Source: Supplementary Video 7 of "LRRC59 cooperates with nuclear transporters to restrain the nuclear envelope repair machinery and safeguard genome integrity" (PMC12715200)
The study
The authors look for proteins that act when the nuclear envelope of cultured human cells ruptures and is repaired, and test one of them, LRRC59, a transmembrane protein of the ER and inner nuclear membrane.

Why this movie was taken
It follows the repair machinery in live RPE1 cells (human retinal pigment epithelial line) depleted of LRRC59 by siRNA (#1), without (top row) or with (bottom row) Leptomycin B (LMB), which blocks the nuclear exporter XPO1. The matching figure panel states that lamin B1 was also depleted; the movie labels do not mention it. Left, green: CHMP4B-mNG, a subunit of the membrane-sealing ESCRT-III machinery (the supplement says eGFP; the frame label says mNG). Middle, red: mCherry-NLS, a nuclear-targeted marker that leaves the nucleus when the envelope ruptures. Right: overlay. Spinning disk confocal, printed clock -20 to 180 min, 2 min per frame; rupture is set as 0 min. Scale bar 10 µm.

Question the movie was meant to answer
Where and when does CHMP4B appear around a nuclear rupture in LRRC59-depleted cells, and does blocking XPO1 make any difference?

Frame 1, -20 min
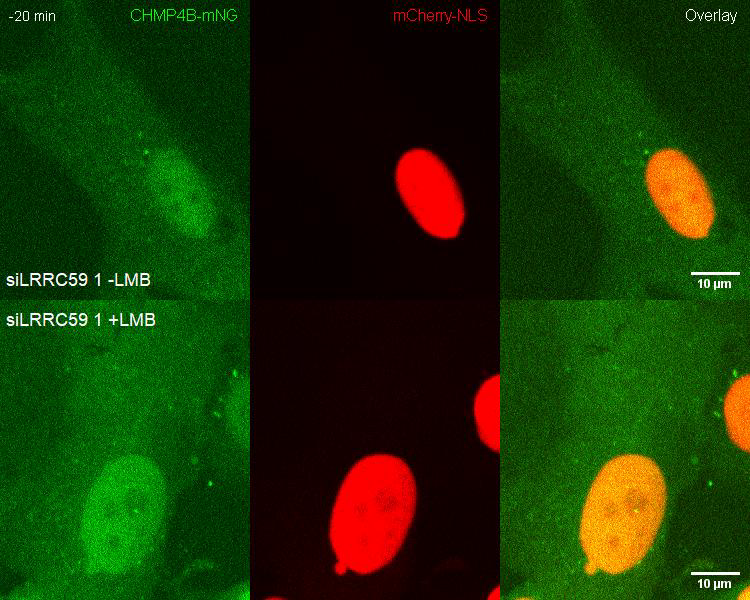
Both nuclei are still sealed and importing: mCherry-NLS, pulled in through the nuclear pores, stays concentrated inside, with almost none in the cytoplasm. The envelope is a double membrane supported by lamins. In other work, losing lamin B1 weakens that support and lets the membrane bulge into rupture-prone blebs. The LMB-treated nucleus already carries a small NLS-filled bleb at one pole, and the untreated nucleus has a slight bump at one end. Both are plausible weak points, but neither is leaking yet.

When the envelope tears, BAF is known to coat the exposed DNA and recruit LEM2, which binds CHMP7. CHMP7 then nucleates CHMP4B filaments that help close the hole. XPO1 normally exports CHMP7 from the nucleus, keeping it from meeting LEM2 in an intact envelope, so LMB may change how much repair machinery is on hand. The experiment asks whether CHMP4B still reaches a rupture without LRRC59, and whether blocking export alters that.

For now CHMP4B is mostly diffuse, somewhat higher in both nuclei than in the cytoplasm and excluded from nucleoli. Its few cytoplasmic puncta are probably endosomal ESCRT sites. No CHMP4B focus marks the bleb or bump, as expected before rupture.

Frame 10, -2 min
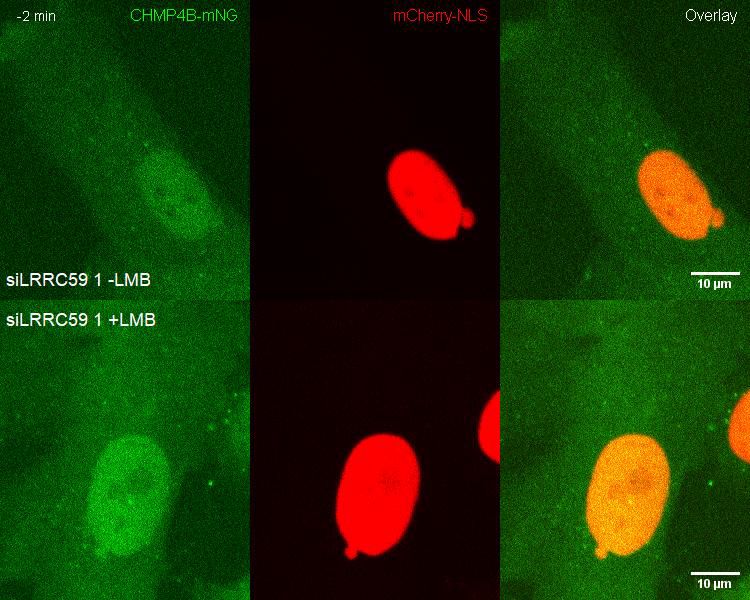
The untreated nucleus now herniates at its weak end. Its contour changes little until about -8 min, then a small bleb stands out beside the earlier bump by -6 min and enlarges through -2 min. Growth this fast suggests nucleoplasm being forced through a gap in the lamina, ballooning the unsupported membrane. In other cells, actin-based compression of the nucleus supplies that pressure (reviewed in PMC7529418). Neither lamina nor actin is labelled here, so both remain inferences.

The bleb fills with mCherry-NLS while the cytoplasm stays dark, so it is open to the nuclear interior but its membrane still holds. The LMB-treated nucleus keeps its bleb with little growth, and it too remains sealed. A bleb can therefore persist for at least 18 minutes without detectable leakage.

CHMP4B forms no distinct focus at either bleb. Bulging alone has thus not visibly recruited ESCRT-III, even with XPO1 blocked, consistent with recruitment needing an actual opening.

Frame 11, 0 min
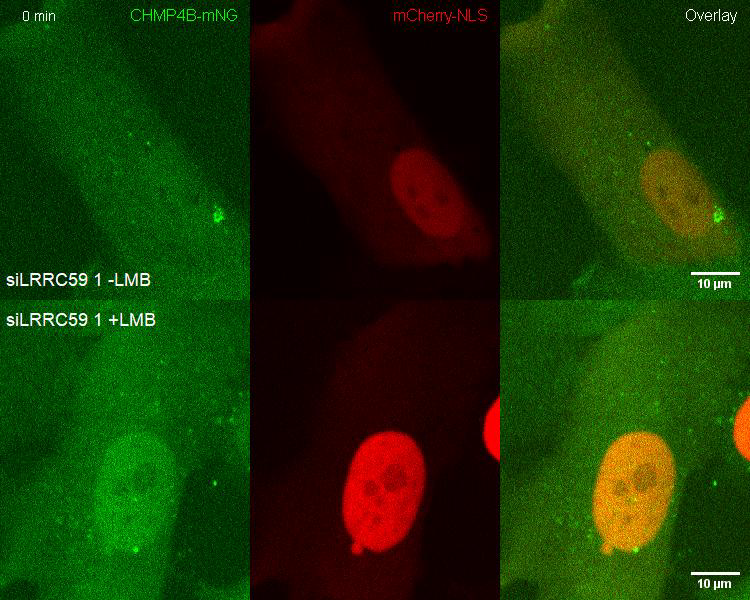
Both envelopes have torn within this 2 min interval, and ESCRT-III is already on them. The untreated nucleus loses most of its mCherry-NLS contrast as the protein floods the cytoplasm, and its bleb no longer stands out, so it has probably burst and emptied or collapsed. CHMP4B gathers there in a tight cluster of puncta, while the diffuse nuclear CHMP4B excess evens out with the cytoplasm.

The LMB-treated nucleus leaks less: some mCherry-NLS reaches the cytoplasm, but the nucleus stays bright. A smaller opening, or one formed later in the interval, could explain this. Its neighbour remains bright, arguing against bleaching. A single CHMP4B focus appears on the nuclear rim several micrometres from the bleb, which stays filled, so the bleb I flagged as the weak point may not be where it tore.

CHMP4B can therefore reach ruptures quickly despite LRRC59 depletion, with or without XPO1 activity. The larger untreated cluster may simply reflect a larger tear.

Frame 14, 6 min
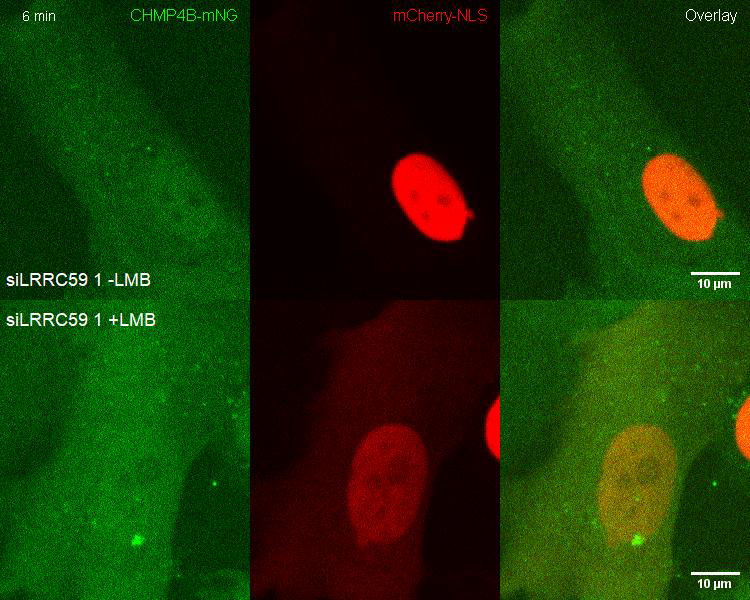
The untreated nucleus has resealed, while the LMB-treated one is still losing its contents. In the untreated cell the CHMP4B cluster shrinks to one focus by 2 min and is gone by 4 min, as mCherry-NLS climbs back into the nucleus and the cytoplasm clears. Recovery needs a closed envelope plus import through pores, so both work here without LRRC59. CHMP4B's departure fits filament disassembly, known elsewhere to depend on VPS4. A small NLS-filled protrusion reappears beside the former CHMP4B site, so the herniated membrane was probably repaired rather than removed.

In the LMB-treated nucleus, mCherry-NLS drains steadily into the cytoplasm, nuclear CHMP4B evens out, and the rim focus enlarges at the same place. ESCRT-III is thus accumulating before any net recovery, perhaps because the hole is larger or assembly is less productive. My suggestion of a smaller LMB tear now looks doubtful: 0 min probably caught an early leak. One cell per condition cannot assign the difference to XPO1.

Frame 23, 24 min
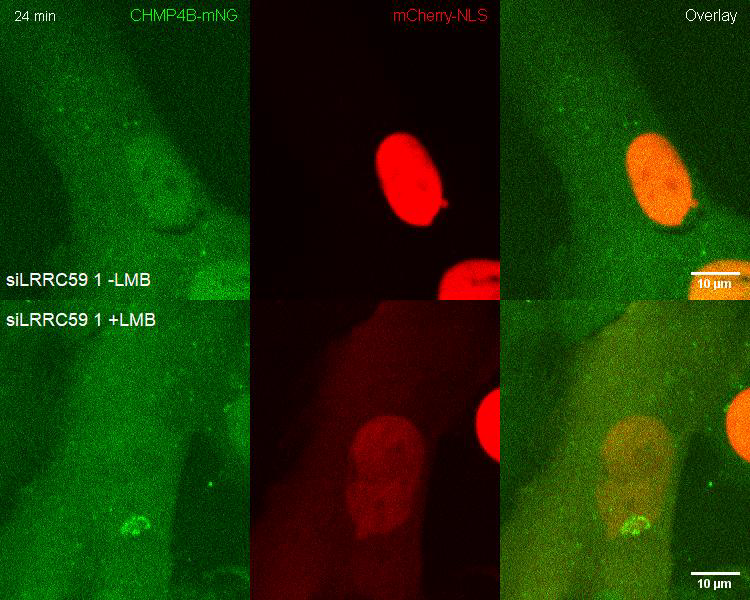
The LMB-treated nucleus briefly regains containment and then loses it again. The compact CHMP4B focus opens into a ring about 5-6 µm across by 12-16 min. From 16 to 22 min mCherry-NLS brightens in the nucleus by about half while the cytoplasm dims, doubling the nuclear-to-cytoplasmic ratio from about 2.5 to 5, so import is outpacing a much reduced leak. CHMP4B weakens by about a quarter meanwhile, as partial closure and filament loss would predict. By 24 min nearly all the gain is gone: the nucleus drops within one interval and the cytoplasm refills, so a weak or partial seal has probably given way. CHMP4B is now a slightly stronger, broken arc of puncta about 6 µm across. It lies over the nuclear end, reaching about 4 µm inside the outline, so it may follow the rim of an opening or membrane spreading on the nuclear surface.

The side of the nucleus dents inward, probably as internal pressure falls. In other work, CHMP7 kept in the nucleus clusters LEM2 (PMC8324300), so LMB could misplace the repair machinery here, but CHMP7 is not visible.

The untreated nucleus stays sealed. Its diffuse nuclear CHMP4B excess is returning by 12 min, showing restored compartmentalization, and its small protrusion has no CHMP4B focus. Repair machinery at a rupture can therefore close it, or fail to hold it closed.

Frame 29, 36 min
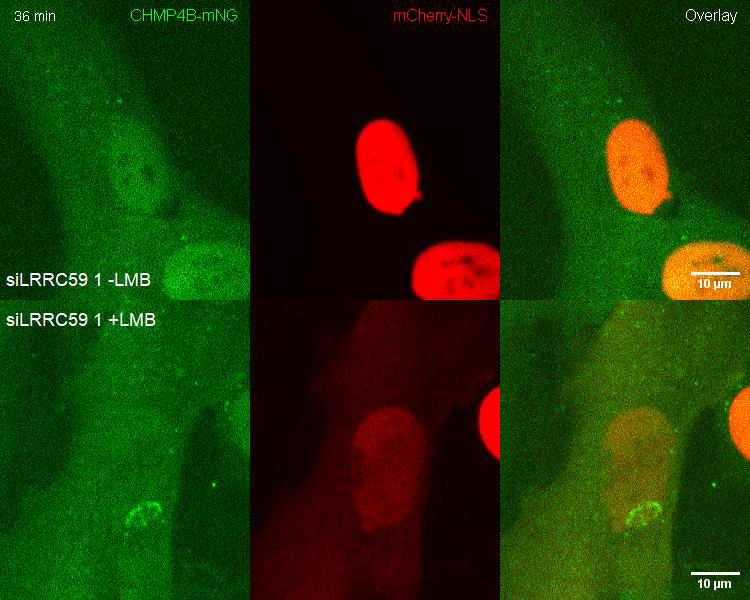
The LMB-treated nucleus is open again after its brief recovery, and its ESCRT-III assembly is spreading. The CHMP4B arc widens from about 6 to 8 µm with no clear rise in total CHMP4B, so existing filaments are probably redistributing more than new ones are adding. One side of the loop lies near the nuclear margin and the other, more continuous side reaches 4-5 µm inward over the nuclear end. This fits CHMP4B following an enlarging opening, or the front of altered membrane advancing over the nuclear surface; a membrane or DNA marker would be needed to tell. mCherry-NLS still fills the cytoplasm and its nuclear level slips a little further, so import is not outpacing leakage. The nuclear outline becomes smoother as the side indentation shallows, so shape can relax without a seal.

After the temporary recovery, this looks like a late failure: CHMP4B is recruited and may even help narrow the hole, but closure does not last and the filaments do not leave. Why is not visible; excess CHMP7 access under LMB remains a guess.

The untreated nucleus stays sealed. Its protrusion persists without a CHMP4B focus, so the repaired site holds despite the remaining deformity.

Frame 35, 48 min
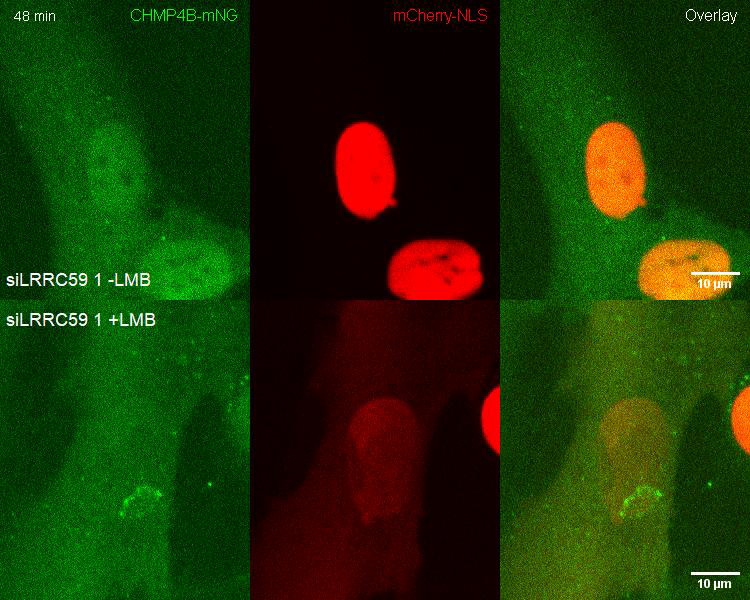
The LMB-treated nucleus is still open, and its ESCRT-III assembly keeps spreading. The CHMP4B loop grows from about 8 to 10 µm across while its total signal does not rise, so its puncta become more widely strung around a nearly empty centre. Filaments constricting a hole should draw that loop inward; this one does the reverse. The spread fits a widening hole or an advancing margin of altered membrane. In this study's companion movie of LEMD2 (Video 6), LMB-treated nuclei show LEMD2 spreading from the rupture over one end of the nucleus, with or without LRRC59 depletion. CHMP4B could therefore be marking part of a similar LEMD2-rich patch, but LEMD2 is not labelled here.

mCherry-NLS drops slightly further to a nuclear excess of about twofold, clearest at the pole away from CHMP4B, so import still has not overcome leakage. The side of the nucleus dents inward again after smoothing at 36 min, consistent with a slack, depressurized nucleus.

The untreated nucleus stays sealed while shifting several micrometres, with its neighbour moving the same way. Its protrusion persists without a CHMP4B focus, so the repair tolerates this movement.

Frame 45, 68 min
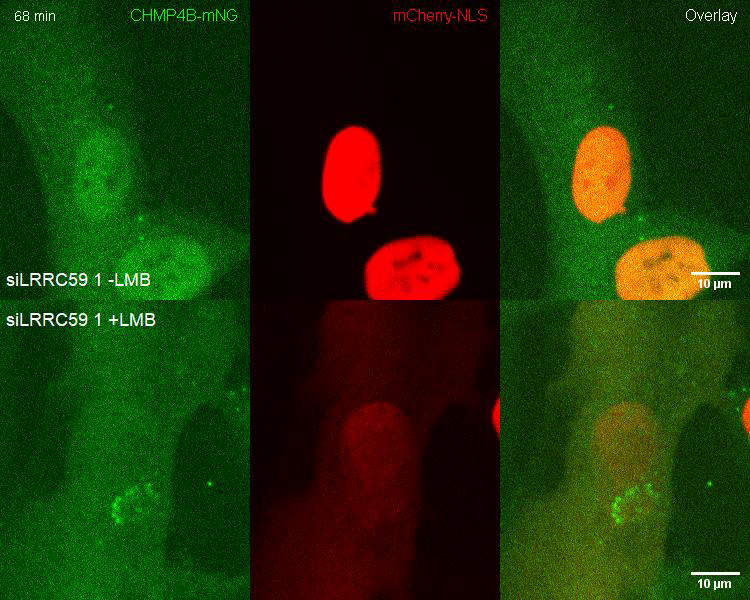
The LMB-treated nucleus suffers another, smaller loss of its contents. mCherry-NLS holds nearly steady until 58 min, then falls by about a sixth across the nuclear body within one interval to 60 min, while nearby cytoplasm brightens a little. A renewed leak fits this better than bleaching, though a small focus shift could add to it. The end carrying CHMP4B and the old bleb also loses contrast and is hard to separate from the cytoplasm by 62-68 min, leaving a brighter body beside a dim end. From 60 min the body begins slowly to regain mCherry-NLS, so import is again slightly ahead.

CHMP4B responds within minutes: its signal rises by roughly a third by 64-66 min, and the loop widens from about 10 to 11 µm, ending as a chain of separate puncta around the dim end. More ESCRT-III thus appears at the damage after the renewed loss, as expected if fresh openings recruit it, but there is no sustained constriction. Discrete assemblies scattered along disrupted membrane would fit.

The untreated nucleus stays sealed as it drifts with its neighbour, its protrusion still filled and without a CHMP4B focus.

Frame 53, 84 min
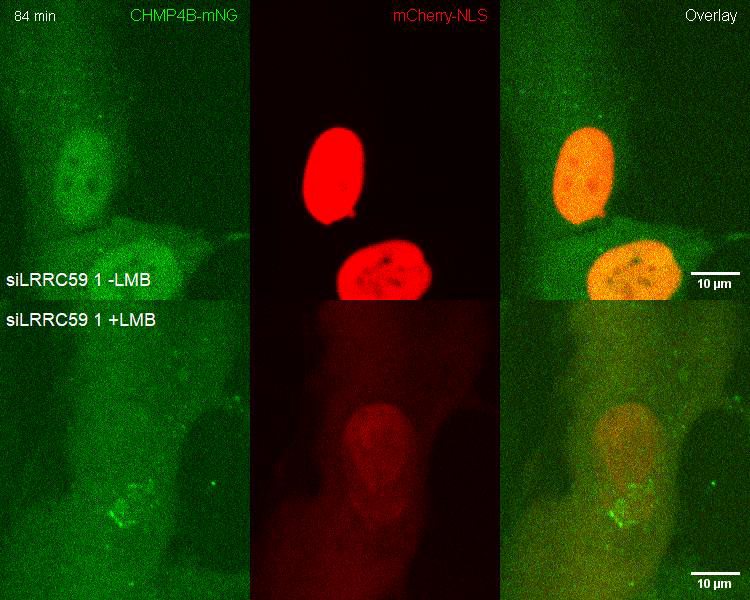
The LMB-treated nucleus is still leaky, but import holds a little more ground. mCherry-NLS in the nuclear body climbs steadily by about a tenth through the interval, continuing the rise that followed the drop at 60 min. It again outlines the whole nucleus from about 74 min, including the end beside CHMP4B, although that end stays dimmer than the body, which now tapers toward it. A narrowing or intermittent leak would explain this; loss of thickness or a tilt of the end could contribute to its dimness. The cytoplasm still holds much of the mCherry-NLS, so this is at most a partial recovery, unlike the untreated cell's return within minutes.

CHMP4B stays at the same end, spread over about 11 µm, but becomes less ring-like. Its puncta bunch and spread between time points, its total signal falls by about a third after 76 min, and by 84 min the strongest signal is a short streak on one side, with fainter puncta beyond. ESCRT-III is probably being remodelled or redistributed along disrupted membrane, without the clearance that accompanied repair in the untreated cell.

The untreated nucleus stays sealed, its protrusion retained without a CHMP4B focus.

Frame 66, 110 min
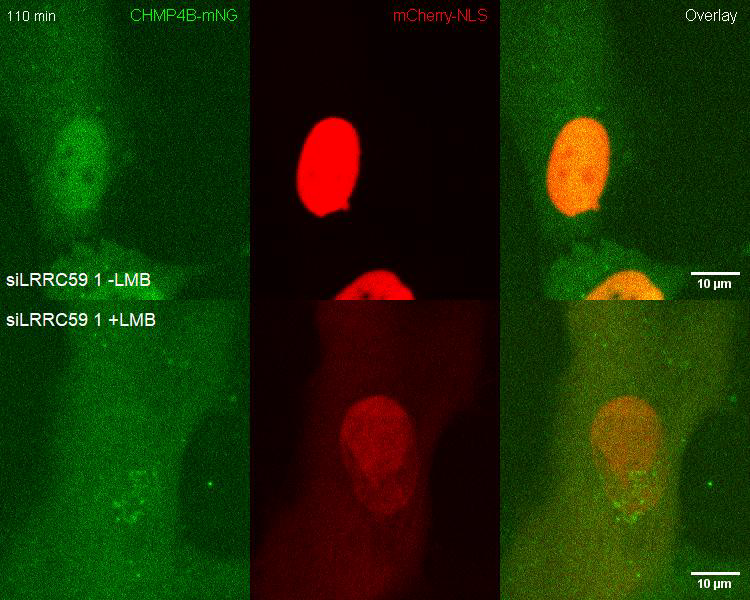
The LMB-treated nucleus is slowly regaining import contrast while its ESCRT-III assembly loosens. mCherry-NLS in the nuclear body rises by about a quarter through the interval while the cytoplasm barely changes, so import is probably outpacing leakage by a small margin. A smaller or intermittent leak would explain this, but the cytoplasm still holds much of the marker and a full seal is not shown.

CHMP4B loses the bright streak seen at 84 min and becomes dimmer, more separate puncta, its total signal falling by about half, mostly between 100 and 104 min. The puncta still spread over about 11 µm. Diffuse cytoplasmic CHMP4B hardly changes over the same time, so partial filament disassembly fits better than bleaching, though a focus shift could contribute. The puncta lie over and around the dimmer end of the nucleus. They may sit on membrane folded over or into that end, which would also exclude some mCherry-NLS.

The untreated nucleus stays sealed, its protrusion still without a CHMP4B focus, even as its cell and the neighbour move apart.

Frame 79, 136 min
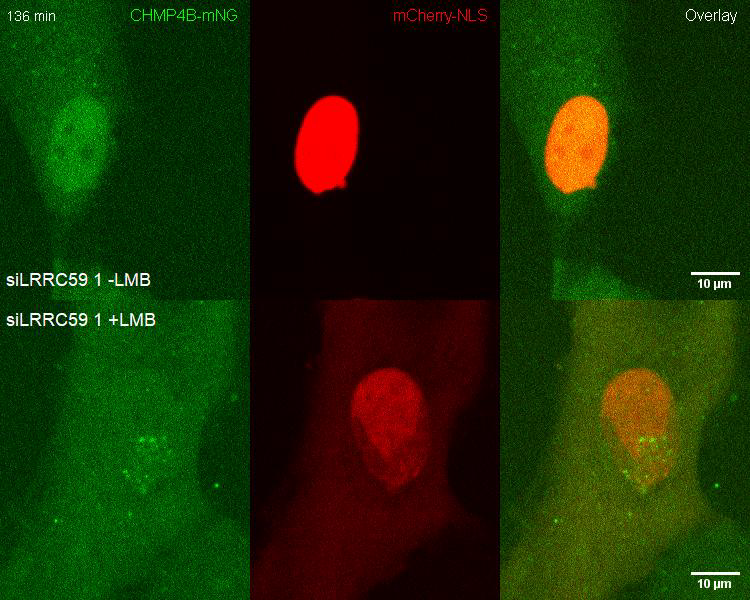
The LMB-treated nucleus keeps brightening while ESCRT-III stays on its damaged end. mCherry-NLS rises by about a fifth in the nuclear body, but much of the cytoplasm also brightens from about 128 min, so the nuclear-to-cytoplasmic ratio stays near three. Import is therefore gaining little, if at all, on leakage here, and part of the brightening may reflect the cell thickening or shifting in focus. The end carrying CHMP4B stays dimmer and narrows toward a point, as expected if it is thin, folded or still leaky.

The nucleus shifts about 5 µm, and the CHMP4B puncta travel with it, whereas a bright spot beyond the cell edge hardly moves. The puncta are thus probably attached to nuclear membrane or chromatin rather than being nearby endosomes. They rearrange over and around the dim end without clearing, so the partial disassembly I suggested at 110 min has not progressed. CHMP4B thus persists on this nucleus long after the untreated cell cleared it.

The untreated nucleus stays sealed as it drifts, its protrusion still without a CHMP4B focus.

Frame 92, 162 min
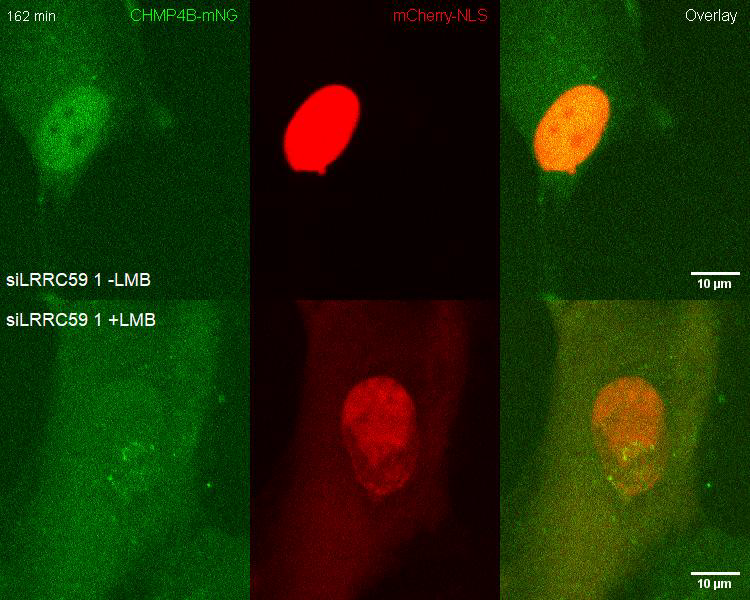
The LMB-treated nucleus gains a little more ground before pausing. mCherry-NLS in the brighter body rises by about a tenth until 150 min while the cytoplasm stays level or dims slightly, taking the nuclear-to-cytoplasmic ratio from about 3.1 to 3.5. From 150 to 162 min it changes little, as if import and leakage were close to balance. The cytoplasm remains well filled, far from the untreated cell's compartmentalization.

The nucleus is now more clearly divided into a brighter body and a damaged end, where mCherry-NLS forms a thin, uneven rim around a dimmer interior. CHMP4B puncta lie mainly along the junction between them, with a few on the outer margin. They keep rearranging and do not constrict, but their total signal falls by about a third while diffuse cytoplasmic CHMP4B stays steady, so filaments are probably being lost slowly. ESCRT-III probably sits on membrane folded across or into this end, which could exclude some mCherry-NLS; without a membrane marker, this is a guess. The end is now rounder, so the pointed shape I noted at 136 min was temporary.

The untreated nucleus stays sealed as it drifts and turns, its small protrusion still without a CHMP4B focus.

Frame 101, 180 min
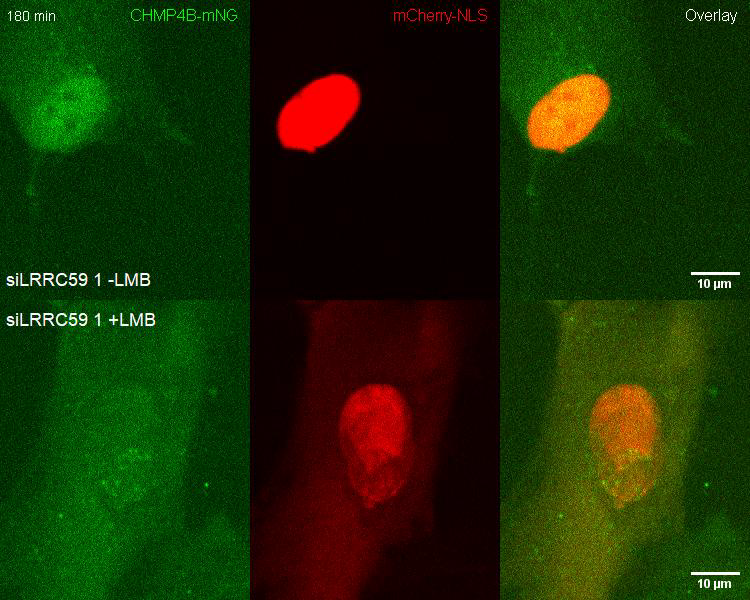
The LMB-treated nucleus ends the movie with containment still incomplete, but still improving. mCherry-NLS in the body rises by another tenth, taking the nuclear-to-cytoplasmic ratio to about 4, yet the cytoplasm remains filled 3 h after rupture. The boundary between the brighter body and the dimmer end is sharper by 180 min. CHMP4B puncta lie along it and around the end's margin. They vary between time points, but their total signal is only about a sixth of its early peak, a much larger fall than in diffuse cytoplasmic CHMP4B, so slow disassembly is likely, with focus a possible contributor. Membrane partly dividing that end from the body would fit, but remains a guess.

The untreated nucleus stays sealed as its cell draws in a thin trailing process. Its protrusion looks flatter at the end, through retraction or rotation, with no CHMP4B focus.

Across the movie, CHMP4B reaches both ruptures within 2 min despite LRRC59 depletion, but clears within 4 min only without LMB. With XPO1 blocked it spreads and persists, and an early recovery collapses; one cell per condition, without an LRRC59-containing control in this movie, cannot establish cause.

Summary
A sealed nuclear envelope lets import hold mCherry-NLS inside; a tear releases it, and ESCRT-III, with CHMP4B as a main filament subunit, is known to help close the hole. Both LRRC59-depleted nuclei start sealed. The untreated nucleus herniates from about -8 min, whereas the LMB-treated nucleus already carries a bleb. Both rupture by 0 min, and CHMP4B is at both sites in that frame.

Without LMB, CHMP4B disappears by 4 min and mCherry-NLS is largely nuclear again by 6 min, so the envelope resealed. It stays sealed to 180 min.

With LMB, mCherry-NLS drains while the CHMP4B focus grows and opens into a ring by 12 min. Between 16 and 22 min the nucleus partly recovers, then loses that gain by 24 min; a smaller drop follows at 60 min. CHMP4B spreads from about 6 µm (24 min) to 8 µm (36 min) and 11 µm (68-80 min), over and around one nuclear end, then fades slowly without fully clearing. Nuclear contrast improves gradually from 60 min, with pauses, but the cytoplasm is still filled at 180 min. By then CHMP4B remains on a dimmer, partly divided end of the nucleus.

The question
The movie answers this partly. CHMP4B's place and timing are clear: it appears at both ruptures within one 2 min interval (0 min), as a cluster at the untreated bleb and a rim focus about 6 µm from the LMB bleb. LRRC59 is therefore not strictly required for recruitment, if depletion was efficient.

The two cells then differ strongly: CHMP4B has cleared by 4 min without LMB, but with LMB it enlarges, spreads to about 11 µm and is still present at 180 min, without full recovery. Companion movies help. Without LMB (Video 5), CHMP4B is transient in both a control and an LRRC59-depleted cell. In Video 6, LEMD2 spreads over one end of the nucleus with LMB, in both control and LRRC59-depleted cells, but not without it. Spreading therefore tracks LMB and, for LEMD2, does not need LRRC59 loss. For CHMP4B the cause is still unresolved here: there is one cell per condition, tear size is unknown, and no LRRC59-containing control has LMB.

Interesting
1. The LMB nucleus can recover and then fail: its nuclear-to-cytoplasmic mCherry-NLS ratio doubles from 16 to 22 min and collapses by 24 min, with another loss at 58-60 min. CHMP4B weakens during the recovery and strengthens after both losses, most clearly the second. Failure to hold a seal may matter as much as failure to make one. I am confident of the first episode, less of the second. Test with faster imaging of CHMP4B and VPS4 in many LMB-treated ruptures.

2. The LMB nucleus divides into a bright body and a dim end ringed by CHMP4B, visible from about 70 min and sharpest at 162-180 min. ESCRT-III may sit on membrane folded over or into the nucleus, perhaps LEMD2-rich as in Video 6. The division is clear, the cause a guess. Test with ER-membrane, DNA, LEMD2 and CHMP7 markers, then electron microscopy; CHMP7 depletion should prevent it if CHMP7 drives it.

3. Nuclear CHMP4B recovers more slowly than mCherry-NLS in the untreated cell: at 6 min mCherry-NLS is largely back, but only about a fifth to a third of the CHMP4B excess is, and it keeps rising to about 20 min. CHMP4B may enter slowly or lack strong import. I am moderately sure of the delay. Test with nuclear photobleaching in unruptured cells.

4. Herniation and rupture can be uncoupled: the LMB bleb lasts at least 18 min without leaking, and CHMP4B then appears elsewhere. Blebs may not always be the weakest point. Confidence is low with two nuclei; test by imaging lamins and BAF in many cells.

